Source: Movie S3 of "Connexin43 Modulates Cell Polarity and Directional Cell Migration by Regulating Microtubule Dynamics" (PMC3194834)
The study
The authors use cultured mouse fibroblasts and neural crest cells, with Cx43 knocked out or with altered forms of Cx43 expressed, to test whether and how this gap junction protein affects cell polarity, directional migration and the microtubule cytoskeleton. One altered form lacks the tubulin-binding domain.

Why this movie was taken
It is a control example, with full-length wild-type Cx43, for the two-colour live imaging of Cx43 and microtubules. An NIH3T3 cell (mouse fibroblast line, which also has its own untagged Cx43) was transfected with tubulin-GFP (green, microtubules) and full-length Cx43 fused to DsRed (red). It was imaged 24-48 h after transfection, at 37°C, by TIRF microscopy (100x objective), which shows only a thin layer next to the coverslip. Single panel, both colours merged. The file opens with a text card. Captured at about 2.7 frames per second (about 0.37 s per frame), played at 10 frames per second; no clock in the frames. Scale bar 5 µm, on the opening card (about 117 pixels, if the card and movie share one scale).

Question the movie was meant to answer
How does Cx43 behave over time, in position and movement, relative to microtubules and the cell membrane in a living cell?

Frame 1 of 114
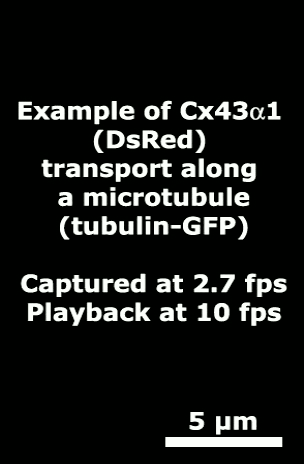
The system is a living NIH3T3 fibroblast delivering the gap junction protein Cx43 along its microtubules. From other work, Cx43 is made in the ER, assembles into six-subunit hemichannels by the trans-Golgi, and leaves in vesicles. Kinesin motors can carry these outward toward microtubule plus ends, which in fibroblasts mostly point to the cell edge, while dynein carries cargo back inward. At the plasma membrane, hemichannels can dock with those of a neighbouring cell to form gap junctions, or stay undocked; Cx43 is later internalised and degraded. Its cytoplasmic tail also binds tubulin, so Cx43 may be both a cargo of microtubules and an anchor or stabiliser for them near the membrane.

Here tubulin-GFP reports the tracks and Cx43-DsRed the full-length protein, both seen only close to the basal membrane. The test is whether Cx43 particles follow microtubules in directed runs, pause, or wander and linger at the membrane. DsRed alone cannot tell a secretory vesicle from an endocytic one or a membrane plaque.

The cell's state is not yet visible: this frame is a text card. It announces Cx43 transport along a microtubule, a claim the coming frames must support.

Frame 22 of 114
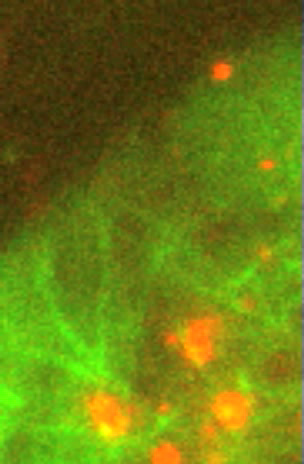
The fibroblast holds its Cx43 in two kinds of structure near the basal membrane. Large Cx43 bodies, roughly 1.5-2 µm across if the card's scale applies, sit deeper in the cell, while smaller puncta lie farther out and one bright spot sits right at the cell margin. The large bodies are too big for single secretory vesicles. They are probably endosomes or lysosomes, clustered carriers or membrane plaques, and overexpression or DsRed's tendency to aggregate could enlarge them. The small puncta are better candidates for transport carriers.

Tubulin-GFP shows a few filaments or bundles that converge in the interior and fan toward the margin, over a haze that is probably largely unpolymerised tubulin. One faint Cx43 punctum lies near the outer end of a short microtubule segment, so it could be riding that track, but overlap alone cannot show attachment. The marginal spot could be membrane Cx43 or a carrier beneath it. This is the first view of the cell, so transport remains untested.

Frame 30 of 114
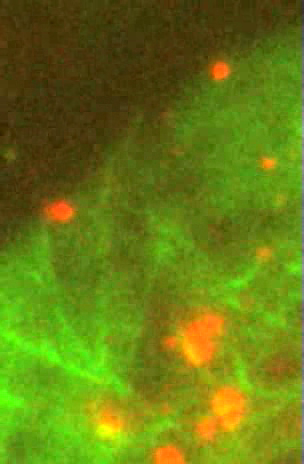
The fibroblast gains a bright Cx43 body at its margin, but this is not yet microtubule transport. Only a faint diffuse Cx43 haze lies nearby before the body appears, sharp, within two frames (about 0.7 s), with no visible run outward from the interior. More probably it dropped into the thin TIRF layer from above, carried by a membrane fold or on a carrier already near the edge. It then lengthens along the margin and shifts inward by less than 1 µm, so it is mobile but stays peripheral. Sudden brightening does not show fusion or insertion.

Microtubules beneath it are rearranging: one arches toward the margin, then is lost from view within about a second, by depolymerising or lifting out of the layer, while a neighbouring bundle persists. The deeper Cx43 body beside them dims, perhaps also by leaving the layer. The other marginal spot and the punctum by the short microtubule barely move over 3 s, consistent with tethering or pausing.

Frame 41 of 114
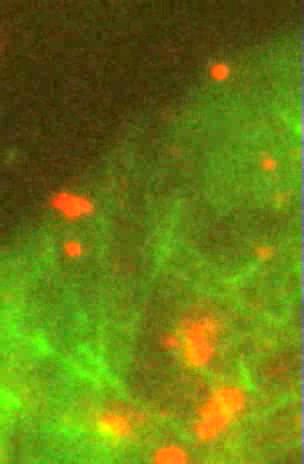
The fibroblast brings a second, smaller Cx43 carrier into view near its edge, though its track is unproven. A punctum faint at first brightens over about 1 s just inside the marginal body, probably by descending into the TIRF layer. It hardly moves, dims over the next second or so, then is bright again about 0.5 µm farther out. A motor or local cytoplasmic flow could give so small a shift, and no distinct microtubule is resolved beneath it.

The marginal Cx43 body becomes two-lobed, compacts, then lengthens in a new direction while sliding about 0.7 µm along the edge, mostly at the end. A paired or flexible carrier fits this better than a flat junctional plaque.

Deeper in the cell, another Cx43 body appears and travels about 1.1 µm in 0.7 s before it passes out of the imaged area. That speed, about 1.5 µm/s, suggests motor transport. Microtubules reshape within seconds, yet the punctum by the short segment stays put, which still favours tethering.

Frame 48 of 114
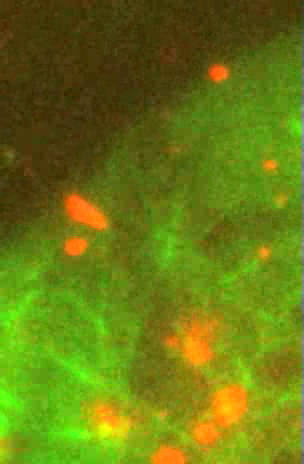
The fibroblast now holds its two peripheral Cx43 bodies at the edge rather than moving them farther. The larger swings its long axis inward and slides about 0.7 µm in the first 1.5 s, then stalls. Pivoting and then stopping suits a carrier caught at one or more attachment points. The smaller one's outward advance ends too, with only a slight shift before it settles, but it grows broader and more oval. It is probably sinking closer to the membrane. Fusion with another carrier is possible, though none is seen joining it, and the two bodies stay separate.

A thin microtubule briefly points toward the smaller body but ends over 1 µm short, and a curved filament later lies in that area, so the track remains unproven. The stationary punctum still marks the outer end of its short microtubule segment, strengthening the case for a lasting association there.

Deeper in, an elongated Cx43 body resolves into two at the end, through fission or separation of neighbours.

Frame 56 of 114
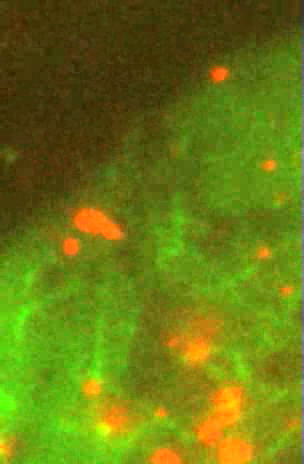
The fibroblast now shows its best candidate yet for a Cx43 carrier on a microtubule. A punctum emerges from the deep Cx43 cluster within about a second, then moves roughly 0.5 µm outward, mostly in under a second. It halts at the inner end of a straight microtubule that has become visible as the oblique bundle nearby fades. A short step and halt suits motor engagement, but it has not yet run along this filament, which fades from view about 2 µm short of the peripheral bodies.

At the edge, the larger Cx43 body moves again, so its stall was only a pause: it slides about 0.7 µm and pivots, mostly in the last second. The smaller body stays nearly in place but turns compact and round, weakening the idea of steady sinking toward the membrane. The punctum on the short segment is still held.

The two deep bodies that had separated touch again, making fission less likely than shifting neighbours. Nearer the margin, beyond the central filaments, a faint new stretch of microtubule comes into view and begins to lengthen outward.

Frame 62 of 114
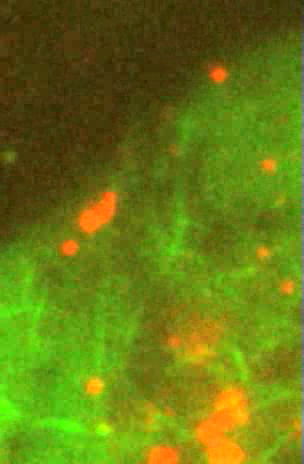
The fibroblast keeps its larger marginal Cx43 body anchored while the free end swings. For about 1.5 s the narrow end points inward, then within 0.7 s it sweeps roughly 1.8 µm toward the cell edge while the rounded end moves only about 0.4 µm. This fits a flexible, probably tubular or multi-part carrier held at one end and pulled at the other by a motor, actin or membrane movement. No microtubule is resolved at the moving end.

The new microtubule stretch nearer the margin lengthens outward by about 0.7 µm in 1.5 s, then pauses. That pace is within the growth range of 3T3 microtubules (PMC6698575), so it is probably a plus end exploring toward the edge.

The candidate at the inner end of the straight microtubule does not run along it, so motor engagement remains a guess. The punctum by the short segment stays put as that filament bends slightly away, weakening my case for microtubule tethering; membrane or cortical anchoring is now as likely.

Elsewhere, a blurred Cx43 spot surfaces and vanishes within about a second, probably crossing the TIRF layer vertically. Deeper in, one Cx43 body fades as a bright microtubule appears beside it, and a small elongated carrier slips past, covering about 1 µm in 0.4 s.

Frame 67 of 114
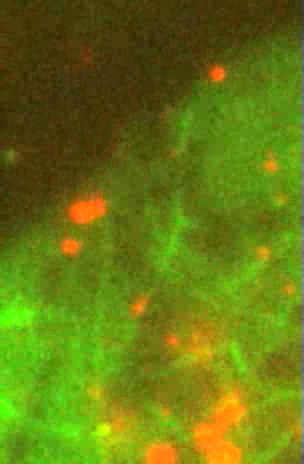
The fibroblast now sends a Cx43 carrier on a sustained outward run, the strongest evidence so far for microtubule transport. A punctum, faint at first, leaves the deep Cx43 cluster, probably the small elongated carrier seen slipping between the deep bodies. Once bright it travels about 2.4 µm in 1.1 s, in nearly equal steps along a smooth path with its long axis roughly aligned. A faint filament lies on part of that path, so a microtubule motor, plausibly kinesin, is the best explanation. At about 2.2 µm/s it slightly outpaces single kinesin-1 or kinesin-3 motors in cultured cells, which average 0.8-1.8 µm/s (PMC2749942); several motors or movement of the track itself could contribute.

The earlier candidate by the straight microtubule instead dims almost in place, so my guess of motor engagement there looks weaker; it probably leaves the TIRF layer.

The marginal Cx43 body stretches, bends, then shortens as its rounded end creeps along the edge, so that anchor yields. The short microtubule again reaches its stationary punctum, reviving tethering as a possibility. The microtubule growing near the margin resumes its advance.

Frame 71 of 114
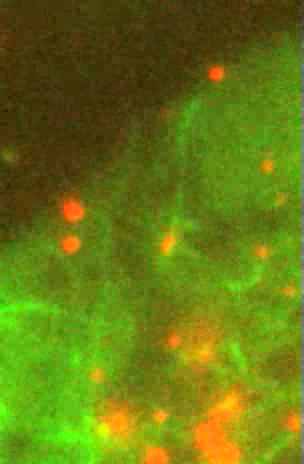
The fibroblast's Cx43 carrier keeps running outward and now joins a resolved microtubule, the clearest evidence yet for track-based transport. It covers about 3 µm more in 1.5 s without pausing or reversing, dims midway, probably by rising slightly in the TIRF layer, then brightens as it meets the inner end of the filament or bundle. It overlaps the tubulin-GFP signal while advancing, and its long axis turns to match the track's curve. Directed cytoplasmic flow would not readily explain that match. The far end of the track is still lengthening toward the cell edge, by about 0.5 µm here, as expected of a growing plus end, so outward movement points to kinesin. The track bends toward the marginal Cx43 spot, but delivery there has not been seen.

The larger edge body rounds up within 0.7 s, its second lobe drawing in or tipping out of the layer. The short microtubule curves into a hook yet still ends at its stationary punctum, which strengthens the case for tethering. The candidate by the straight interior microtubule returns about 0.7 µm farther out, so slow transport there is possible again if it is the same particle.

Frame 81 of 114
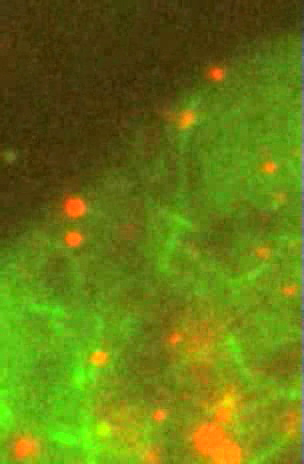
The fibroblast moves its Cx43 carrier along the resolved microtubule almost to the cell edge, where transport slows sharply. The carrier covers about 4.5 µm in the first 1.9 s, briefly reaching about 4 µm/s, then only about 0.9 µm in the next 1.9 s, without reversing. It stays on the filament and turns with its curve. The filament's inner bend holds its place as the carrier passes, so the track movement I suggested earlier probably contributes little, and motor-driven transport is the best explanation.

The carrier does not slow because its track runs out. The microtubule's growing end has reached within about 0.5 µm of the bright marginal Cx43 spot, about 2 µm beyond the carrier, and it begins to withdraw only at the end; the spot hardly moves. Cortical actin, competing motors or early capture near the membrane could cause the slowdown. The carrier overlaps a faint Cx43 patch at the margin but remains about 2.3 µm short of the bright spot. No fusion or membrane delivery is seen.

The other two edge bodies stay nearly still and rounded, consistent with tethering. The punctum at the hooked microtubule stays put while that filament fades and straightens, so the filament alone may not hold it. Deeper in, the punctum beside the straight interior microtubule steps about 0.8 µm outward.

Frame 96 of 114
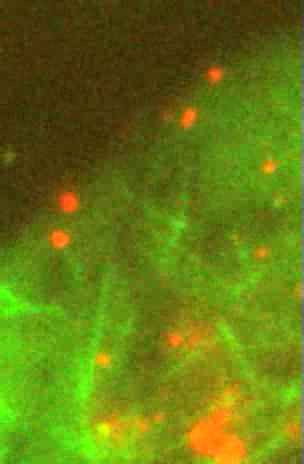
The fibroblast now holds the delivered Cx43 carrier at its margin while the track's end withdraws past it. After a small final advance, the carrier stays within about 0.15 µm for some 5 s. The outer microtubule end, which had lain beyond the carrier, retreats inward by over 1.5 µm in about 3 s and leaves it behind. A retreat near 0.5 µm/s, progressing from the tip, suits depolymerisation better than lifting from the TIRF layer. Because the carrier is not drawn back, cortical actin or the membrane probably anchors it. It stays compact and separate from the faint marginal patch, so fusion is unproven.

The smaller edge body slides about 0.6 µm along the margin in small steps, no longer stationary. It briefly shrinks as the larger body swells, then both recover, so tilting or depth changes fit better than lasting transfer.

Deeper in, the straight interior microtubule shows about 1.6 µm more of its outer length within about a second, too fast for typical 3T3 growth of about 0.35 µm/s (PMC6698575), so that stretch probably enters the layer; it then lengthens slowly. The interior punctum beside it nearly vanishes and returns close by. The punctum by the hooked microtubule stays put as that filament reappears next to it, so an association there remains possible.

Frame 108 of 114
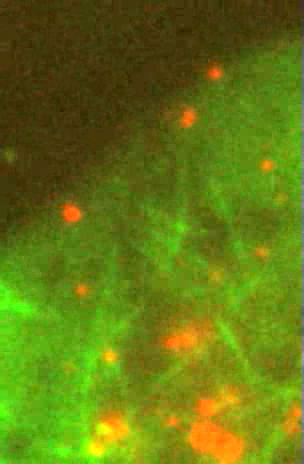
The fibroblast now pulls one of its edge Cx43 bodies back into the cell, so peripheral holding is reversible and Cx43 moves both ways. The smaller body creeps inward by about 0.6 µm over the first 2.2 s, then covers about 2 µm in the next 1.5 s, peaking near 2.8 µm/s between two frames. It then stops, smaller and dimmer, probably having risen partly out of the TIRF layer. Its route roughly follows a faint filament seen just inward of it at the start, so dynein pulling it along a microtubule is plausible, though the brief peak is fast for dynein, which averages about 1.2 µm/s in HeLa cells (PMC13016606). It does not ride the brighter straight interior microtubule, which lies about 1 µm to one side. An endocytic carrier would fit, but no internalisation is seen.

The larger body shifts about 0.5 µm, mostly early, and stays at the edge; the two therefore are not firmly linked. The delivered carrier remains anchored. The interior punctum nearly vanishes again, then returns close by, favouring a local hold with changes in depth.

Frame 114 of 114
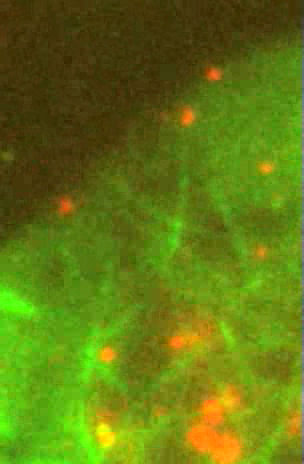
The fibroblast still holds Cx43 at its margin, but its grip on the larger edge body looks flexible in depth. That body shrinks and almost vanishes within about 0.7 s, then returns over the next second, compact but dimmer and only about 0.3 µm farther out. Lifting out of the TIRF layer and settling back explains this better than fusion, which would not restore a discrete body; replacement by another carrier is possible. The delivered carrier stays put.

The retrieved body vanishes in one frame, probably rising deeper. The interior punctum brightens slightly at that moment, but it lies about 3 µm away, still too far for a motor step between frames, so merging is unlikely. The punctum stays as the outer part of the microtubule beside it fades, again arguing that this stretch does not hold it.

Overall, the movie supports outward transport along a microtubule and lasting but reversible peripheral retention. It does not show membrane insertion or Cx43 anchoring microtubules.

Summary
Cx43 leaves the trans-Golgi as hemichannels in vesicles that motors can move along microtubules (PMC10298996). Times here run from frame 22, the first live view in my notes. Distances assume that the opening card and the movie share one scale.

At the start, the fibroblast holds large Cx43 bodies, about 2 µm across, inside and smaller ones near its edge. Within 1 s another Cx43 body appears at the margin, probably from above the TIRF layer. By 15 s it is elongated and swinging, about 2 µm long.

From about 12 to 20 s a microtubule end near the margin lengthens by about 2.5 µm, roughly 0.3 µm/s, a normal growth rate for 3T3 cells (PMC6698575). From about 15 to 20 s a carrier runs outward roughly 10 µm at about 2 µm/s, fast but plausible for kinesin. It meets this microtubule by 18 s, slows to about 0.5 µm/s near the edge by 22 s, then stays there to 34 s. The microtubule's end, which had grown beyond it, withdraws past it between about 21 and 25 s. Around 28-31 s a smaller edge body moves inward about 2.5 µm, peaking near 2.8 µm/s.

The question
The movie answers this partly. Cx43 carriers make directed runs, pause, stay at the periphery and sometimes return inward. The best evidence for microtubule transport is the run in frames 62-81, especially 71-81, where one carrier follows a resolved filament and its curve toward the end that is growing. Frames 81-114 show it held near the edge after that end retreats. Frames 96-108 show inward movement, with only a faint possible track.

The relation to the membrane remains unresolved: TIRF places Cx43 near the basal surface, but neither fusion nor insertion is seen. One clear run in one overexpressing cell cannot show how common this is, and nothing here tests tubulin binding.

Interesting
1. The delivered carrier slows four- to fivefold while about 2 µm of track still lies ahead, then stays within about 0.15 µm as the microtubule end shrinks past it (frames 76-114). Cortical actin or a membrane tether may capture it. I am confident of the retention, less so of the mechanism. Two-colour actin imaging, with brief actin disruption, could test it, and a pH-sensitive extracellular Cx43 tag would reveal fusion.

2. A smaller edge body creeps inward, then runs (frames 96-108). Release from a tether followed by dynein transport is plausible; I am moderately sure of the movement and unsure of its cause. Acute dynein inhibition and surface labelling of Cx43 would separate endocytic return from retrieval of an undelivered carrier.

3. The larger edge body bends, pivots and becomes compact (frames 41-81), then almost vanishes and returns near the end. It may be a flexible tubule or linked vesicles rather than a junctional plaque. I am moderately confident; DsRed aggregation could contribute. Correlative electron microscopy and a monomeric tag would test this.

